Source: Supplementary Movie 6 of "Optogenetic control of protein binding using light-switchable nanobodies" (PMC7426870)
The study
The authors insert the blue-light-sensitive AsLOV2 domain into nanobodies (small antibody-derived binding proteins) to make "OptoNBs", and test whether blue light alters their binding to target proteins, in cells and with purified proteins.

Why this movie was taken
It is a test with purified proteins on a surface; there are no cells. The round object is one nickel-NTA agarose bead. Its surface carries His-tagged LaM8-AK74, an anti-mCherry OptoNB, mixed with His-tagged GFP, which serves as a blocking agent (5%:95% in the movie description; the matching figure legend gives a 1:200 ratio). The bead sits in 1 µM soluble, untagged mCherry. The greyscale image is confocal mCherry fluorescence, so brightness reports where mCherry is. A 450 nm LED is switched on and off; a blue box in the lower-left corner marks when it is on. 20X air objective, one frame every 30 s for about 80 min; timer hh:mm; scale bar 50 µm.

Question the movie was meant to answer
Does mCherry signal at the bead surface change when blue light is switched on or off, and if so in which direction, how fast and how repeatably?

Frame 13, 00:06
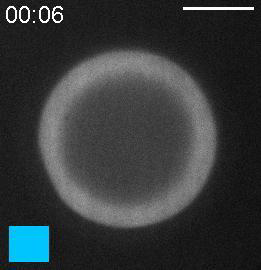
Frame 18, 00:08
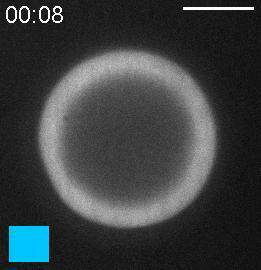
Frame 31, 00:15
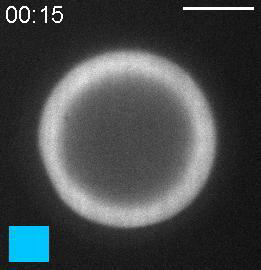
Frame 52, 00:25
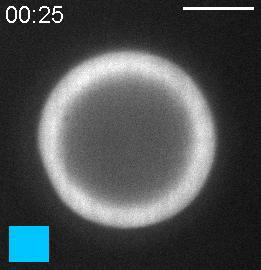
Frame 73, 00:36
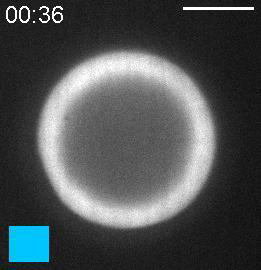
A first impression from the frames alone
A rough mass balance questions diffusion with recapture as the whole slow step. The notes favour recapture in the gel. The numbers in the frames allow a check. The rim gains about 20% of its dark level in roughly the first minute, in a shell about 18 µm deep on a bead about 125 µm across. By eye the dark rim is about three to four times as bright as the solution. With a typical fluorescent-protein diffusion coefficient of about 90 µm²/s in water (established knowledge), that uptake should lower solution signal at the bead by roughly a tenth, close to the 7-9% dip recorded. Agreement supports real depletion, but also implies that the bath still supplies most of its mCherry. The free gradient across so thin a shell should be modest unless diffusion in the gel is very slow. Diffusion, even slowed by a bound-to-free ratio of a few, would then be expected to finish in about a minute or less, not with a 4 min half-time. So a local slow step, such as slow binding or slow conversion of the nanobody, may be needed. This conflicts with the outside-in order and core lag, which favour transport. An unknown detector offset in the solution signal could reconcile them by making the true bound-to-free ratio larger.

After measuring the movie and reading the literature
Slow bead loading is mostly mCherry transport
In this one bead, slow filling and emptying is best explained by mCherry having to diffuse to and through a gel full of binding sites, as the authors already say; no slow light-driven change in the nanobody is needed for filling, though a short extra delay on emptying is possible.

The first reader asked whether diffusion with recapture is slow enough to explain this bead, and suspected a slow step in the nanobody. What can be seen holds, in one bead with one loading and one release. The bead is about 126 um across, its dark rim is 3.9 times the raw solution signal, the rim gains about a fifth in the first minute of the movie clock, and the solution dips about 10% and later overshoots about 11%. The core dips at light-on and rises at light-off, and half-times lengthen inward, from 7 frames at the outer rim to 25 in the core. mCherry is being drawn from, and returned to, its surroundings.

The cause is inferred, not seen. No bead of another size, dark-locked bead, camera offset or raw timestamps were available. Within those limits, a diffusion model with instant switching reproduces the rim and the sign of both core features, while a well-mixed bead with only slow local steps reproduces neither and fits ten times worse. A slow light-on step adds nothing to the loading fit. The paper's interferometry shows unbinding in seconds, and its coating series slows from about 30 s to 2 min to over 20 min at 0.5, 5 and 33%. The paper attributes this to local depletion. The reader's own refutation test is met in direction, though not in proportion.

Several measurements cut the other way. An extra dark step does improve the release fit, at 29 or 86 s depending on the clock. Fixing the literature 55 s makes the fit worse at 10 s per frame and better at 30 s. Free fits want bath diffusion several times below that of a fluorescent protein in water, and the solution dip lags uptake. Neighbouring beads could explain both, but I could not test that. With zero offset, the reader's estimate of about a minute for diffusion outside the bead is correct.

The time axis matters most. Supplementary Fig. 4c's 5% panel overlays this movie at 10 s per frame at 11 of 11 points read, not at the stated 30 s, whereas Movie 5 and Fig. 4f agree at 30 s. Either the stamp or the axis is wrong threefold; I could not tell which. At 10 s the whole-bead half-time is 1.8 min and the tension largely goes; at 30 s it is 5.5 min and some remains. Fig. 4e also seems, by eye, to pair this bead's pictures with the 0.5% bead's trace.

So the main conclusion is already in the paper, and a main slow nanobody step is not supported.

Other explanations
Local slow conversion or binding as the main step, 7%: against it are core dip and overshoot, outside-in order, coating dependence and BLI. For it: transport with D=90 and an isolated bead on the 30 s clock underperforms.
Dark relaxation of the nanobody adding a delay on release, 45%: improves the fit, and Movie 5's sparse bead regains 35, 65, 83, 92% in four frames, about 45 s on its 30 s clock. Against: fixing the literature 55 s is worse than no local step at 10 s/frame (503/459 v 427/396), though better at 30 s/frame (567/373 v 797/554). Neighbour crowding may mimic it.
Direct blue-light effect on mCherry, 2%: changes are gradual, no upward step at light-off.
Bleaching, focus or drift, 2%: ring ends at 103.4 v 101 at start.
Clock error: figure axis or movie stamp wrong by 3x, about 90%. Which one is unknown. Physics does not decide: with offset held below the darkest solution (20.6), 10 s is better without or with a free dark step (wall geometry 205 v 312), but 30 s is better with 55 s fixed in wall geometry (373 v 459) and worse in free geometry (567 v 503).

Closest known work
Nearest: PMC7426870 (source, opened): same experiment and same conclusion (depletion-limited, density-dependent). Left over: the core and solution traces, the model comparison and the 3x time-axis mismatch.
PMC7427095 (OptoMB companion, opened at bead passages): LOV monobody on Ni-agarose beads with a dark-locked C450V control, and a stated 55 s wild-type lit-state lifetime; the passages read do not test transport.
PMC3867380 (AsLOV2 variants, opened at passages): V416T reverts in 2.6 s, 21-fold faster than wild type, so about 55 s.
Not opened, search openings only: PMC6399385, PMC8239496 (light-controlled purification), PMC6406023 (reviews re-binding).

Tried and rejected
Offset from noise versus mean: negative intercepts, -1.7 to -13.5, unusable. Quasi-steady solution fit for D: 33-40 um2/s at 30 s or 97-120 at 10 s, but wrong spatial fall-off and a lag, so not used. First full fit with solution included underpredicts the solution dip about twofold. Literature-fixed fits in a check withdrawn as a clock test: they stopped early and two 30 s fits used offsets of 21-24.5, above the darkest solution value of 20.6; redone with a cap in checks, still not decisive. Several fixed-D fits in those calls stopped at their step limit. My first report's 2-5 min for external diffusion used the shell ratio for the whole bead; corrected here to half-times of about 1-2.9 min.

